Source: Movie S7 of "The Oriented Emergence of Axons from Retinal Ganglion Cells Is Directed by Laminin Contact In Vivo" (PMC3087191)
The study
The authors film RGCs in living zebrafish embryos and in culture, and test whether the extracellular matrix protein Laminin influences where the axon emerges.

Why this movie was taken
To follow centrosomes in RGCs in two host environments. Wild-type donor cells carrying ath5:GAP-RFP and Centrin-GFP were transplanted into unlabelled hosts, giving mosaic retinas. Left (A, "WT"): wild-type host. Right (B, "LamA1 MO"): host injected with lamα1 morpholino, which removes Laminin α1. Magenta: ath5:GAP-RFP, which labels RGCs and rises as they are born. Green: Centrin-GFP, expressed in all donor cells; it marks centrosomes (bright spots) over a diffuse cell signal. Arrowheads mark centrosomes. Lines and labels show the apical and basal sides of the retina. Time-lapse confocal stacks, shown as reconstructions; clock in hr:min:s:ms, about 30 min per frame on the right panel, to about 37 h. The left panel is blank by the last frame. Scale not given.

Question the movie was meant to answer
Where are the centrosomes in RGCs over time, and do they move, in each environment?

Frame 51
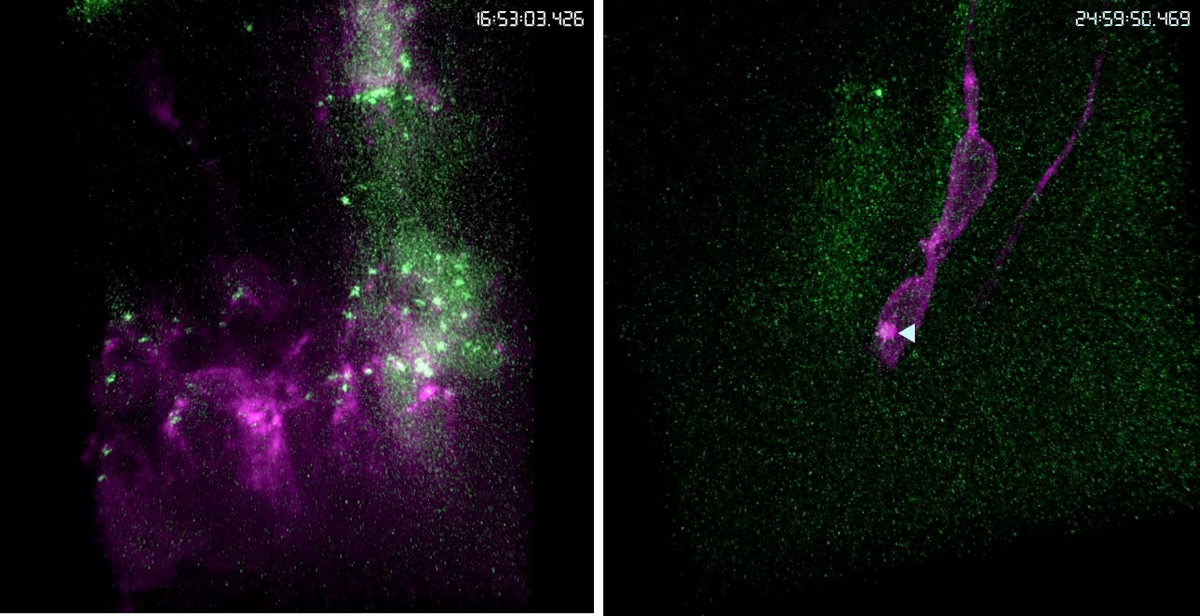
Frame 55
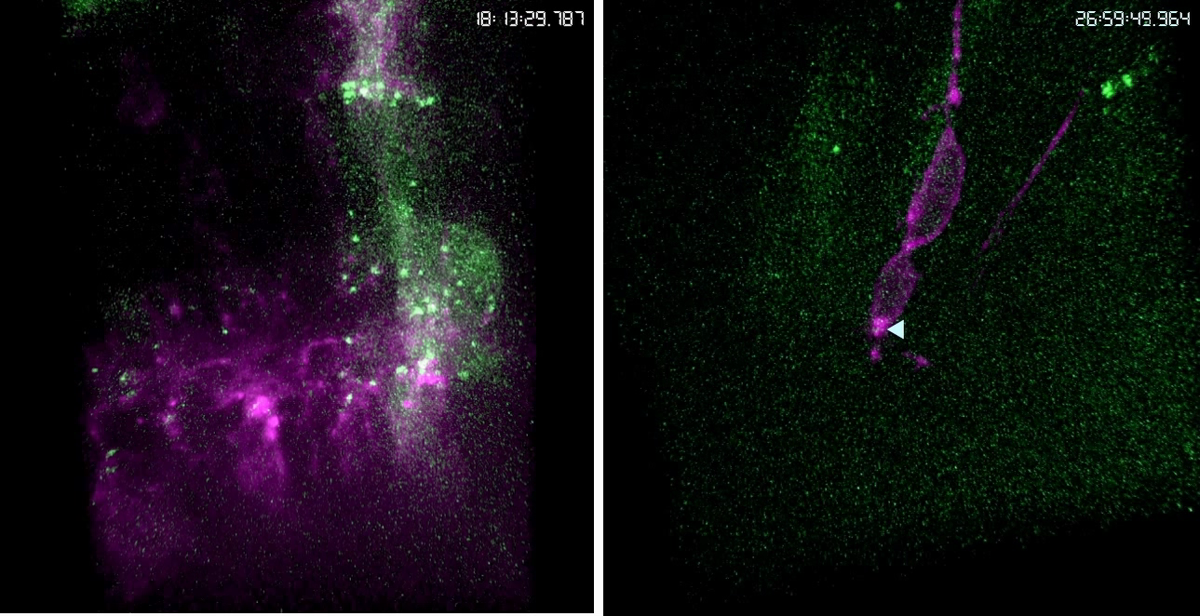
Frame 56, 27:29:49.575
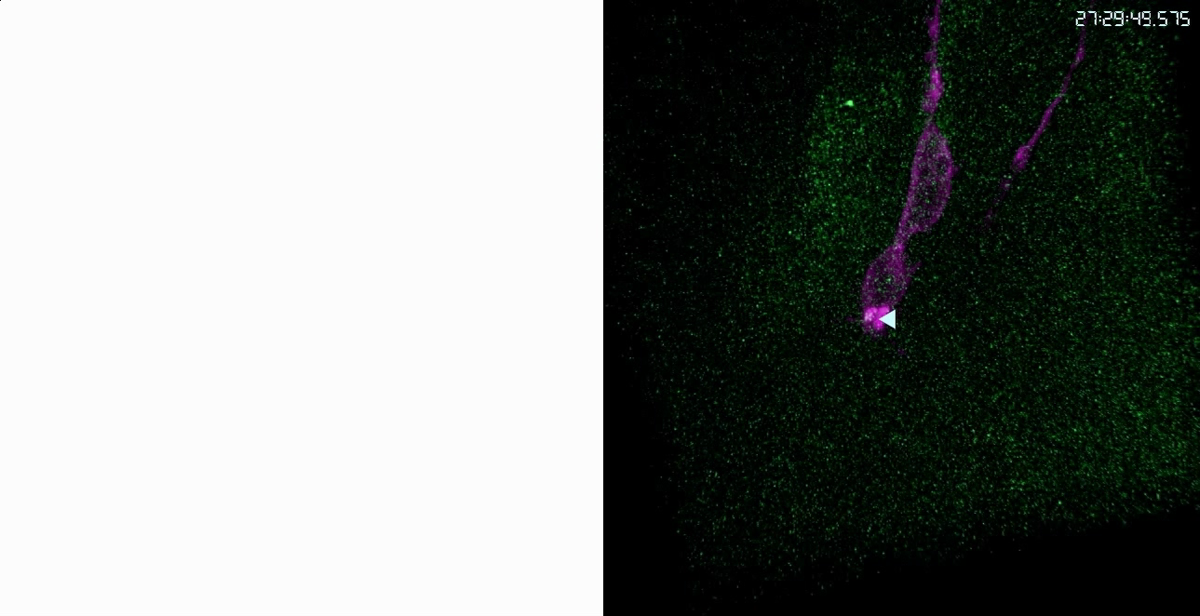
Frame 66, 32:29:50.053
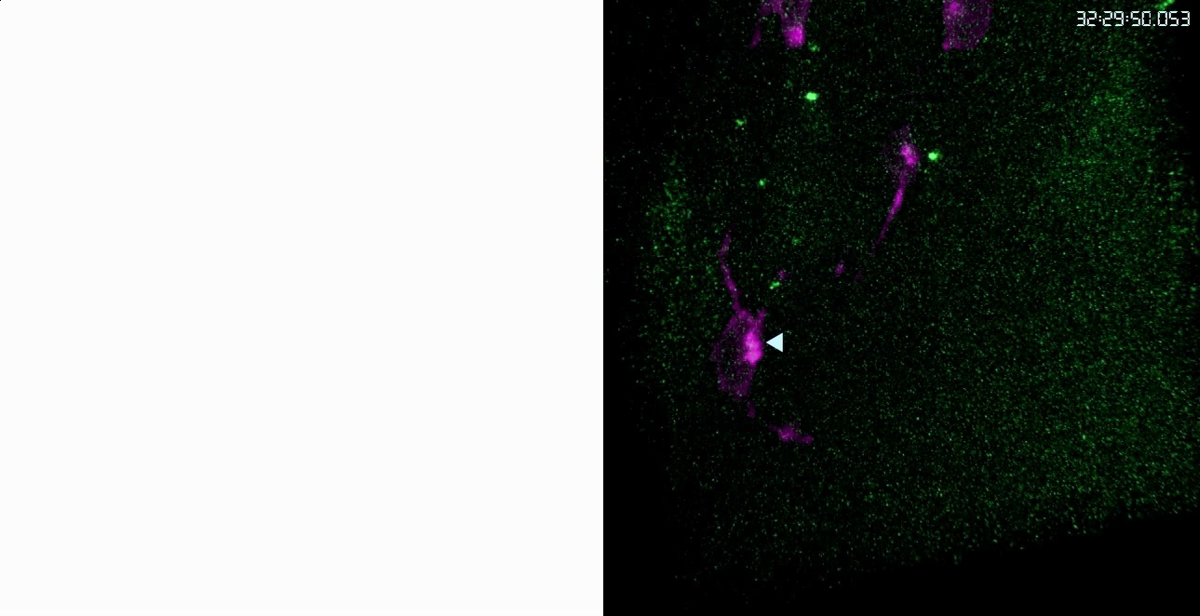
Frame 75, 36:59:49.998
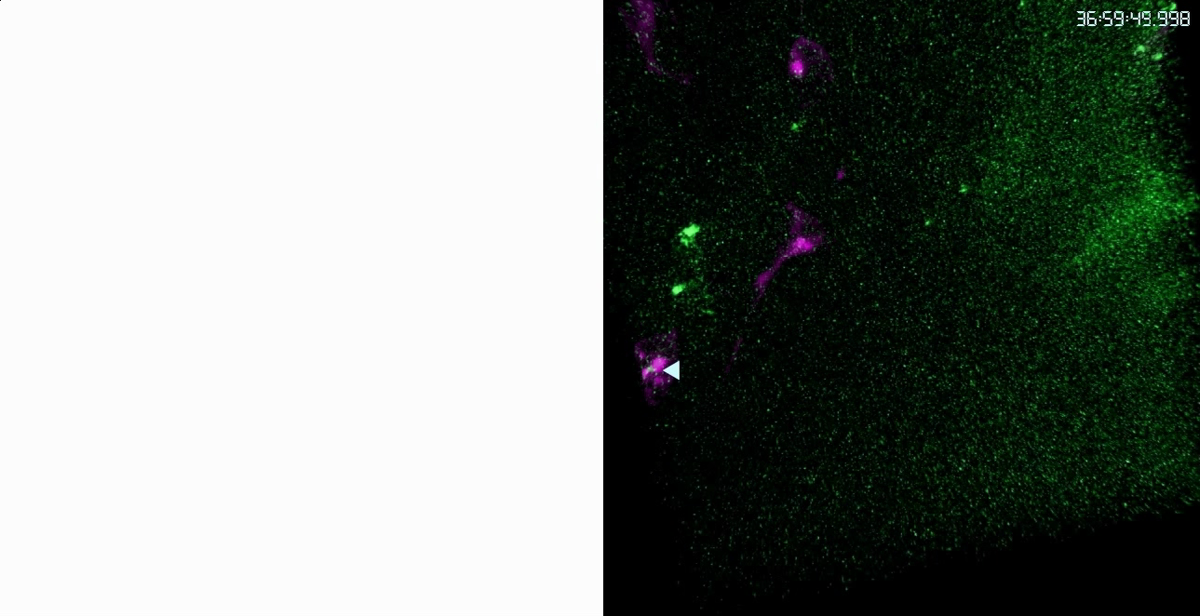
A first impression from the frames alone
Loss of the thread to the upper cell is followed by sprouting at that site, then by centrosome reorientation toward it. The thread joins the somata at 27.5 h and is gone by 28.5 h, when short prongs already stand on the freed apical pole. Two longer processes are present by 30.5 h. The GAP-RFP patch and marked centrosome leave the basal pole only after this, reaching the apical side by about 34 h. The order is contact loss, sprouting, then centrosome movement. Cell contact may have suppressed apical sprouting or kept the centrosome on the opposite side, acting as a substitute polarity cue when Laminin is missing. This is inference from one cell.

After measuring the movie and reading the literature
Nerve cell sprouts after separating from its neighbour
In one young ganglion cell of a zebrafish retina lacking Laminin, a thin link to the cell above is lost, processes grow at that end, and about three hours later the centrosome drifts back there; this resembles the known loss of the apical process before dendrites form, and whether the neighbour had any controlling role is untested.

What is missing comes first: nobody cut the link, removed the neighbour or filmed a single Laminin-depleted RGC in the movies opened, so cause is untested, and the sequence rests on 1 of 1 linked pair.

In the Laminin-depleted host a marked retinal ganglion cell is joined to a labelled cell above it for about 20 hours. Signal along the link is strong through frame 57 (about 28.0 h) and near background in 6 of 6 frames from 58 (28.5 h). Apical prongs stand at frame 58 and two longer processes at frame 62. The centrosome remains near the basal pole to frame 63 and climbs from 0.23 to 0.69 of the soma length by frame 68, about 3 h after separation at the start. That late order is real.

A recount went partly against my reading: clear apical prongs on the lower soma appear in only 2 of 16 linked frames (45, 56), but in 9 of 9 separated frames. So growth does rise sharply at separation, although it is not forbidden by contact. A role for contact in restraining sprouting stays possible, at about 20%.

The centrosome half of the proposal fails in this cell. In the usable linked frames between 34 and 43 the centrosome lay in the apical half, near the contact, and it moved basally at 21.5 h with the link intact. Isolated RGCs in culture show the same roaming in 2 of 2 cells, the condition that the first reader named as refuting.

The best account is the known developmental sequence, late and loosened by lack of Laminin. In the wild-type panel 1 of 2 marked cells makes similar apical prongs as its apical process shortens, with 39 of 44 centrosome markers at or above mid-soma in that cell; the automatic measure failed for the other cell. Wild type therefore matches the sprouting but not the swing. The source paper reports multipolar Laminin-depleted RGCs and centrosomes going basal and back apical, shows this cell in Figure 4E before and after separation, and models it in Figure 8B without a neighbour. The nearest paper, PMC4823885, describes in wild type a cilium that moves after apical retraction and ends at the base of the dendrite-forming protrusion, and draws the parallel with Laminin depletion itself. What is left as new is only the timing relative to separation from a neighbour.

The upper soma moves apically at the same moment, so tearing, a contact signal and a shared programme cannot be separated here. Cutting the link early and late, and comparing single with paired RGCs in Laminin-depleted hosts, would decide.

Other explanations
(a) Contact or attachment to the upper cell suppressed apical sprouting. For: 2 of 16 linked against 9 of 9 separated frames with apical prongs. Against: not absolute (frames 45, 56); the same time order is expected if detachment and sprouting are two steps of one programme; n = 1. About 20%.
(b) Contact held the centrosome at the opposite pole. Against: in the usable linked frames from 34 to 43 it lay in the apical half, near the contact; it went basal at 21.5 h with the link intact and left about 3 h after the break. For: it did stay basal through the last 6.5 h of contact. About 3%.
(c) Mechanical tearing by the upper cell's apical movement, with no signalling role. For: simultaneous jump. Overlaps with (a) and the main account; about 5% as the sole cause.
(d) Projection or registration artefact: background-level path in 6 of 6 later frames, about 2%.
Nature of the link (separate question): own apical process along the neighbour is favoured by the line beside the upper soma near frame 37; a sister-cell bridge is not excluded, no division seen.

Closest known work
Nearest: PMC4823885 (opened): wild-type zebrafish RGCs; after apical retraction the cilium may vanish or take non-apical positions, and at the onset of dendritogenesis is at the base of the protrusion that branches into dendrites; it compares this with centrosome movement after Laminin α1 knock-down. Same: order of apical retraction, filopodial activity, organelle at the base of processes. Differs: cilium marker, wild type, faster, no linked neighbour. Left as new: only the timing relative to separation from a linked neighbour, in one cell.
PMC1636330 (opened): apical process detaches, centrosome stays apical (20 of 20 cells during retraction, 2 later lateral). Differs: no basal swing.
PMC2988773 (opened): dendrites first explore several directions, then become apical. Differs: no centrosome.
PMC3087191 (source, opened): same cell; separation not discussed.
PMC5653239 (not opened, abstract only): centrosome retention in neuronal delamination.
No paper on neighbour contact suppressing RGC apical sprouting was found in the searches.

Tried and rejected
Whole-mask soma segmentation merged both cells before separation, replaced by a watershed split with failed frames dropped. Wild-type centrosome check by arrowhead: left cell 39 of 44 arrowheads at or above mid-soma, lowest 0.41; arrowheads sit just below the centrosomes, and processes enlarge the mask. Right cell not usable as a measurement: of 19 values, 3 exceed 1 (mask lost) and 3 are 0.03-0.07, apparently not the cell's marker (frame 1 is probably the Basal label; 23 and 24 unexplained). By eye its centrosome looks apical. Contact as centrosome-repelling cue: rejected. Projection artefact: not supported. mmc9 has isolated cells on Laminin beads, not a test of cell contact. Citation of a frame 42 prong withdrawn.

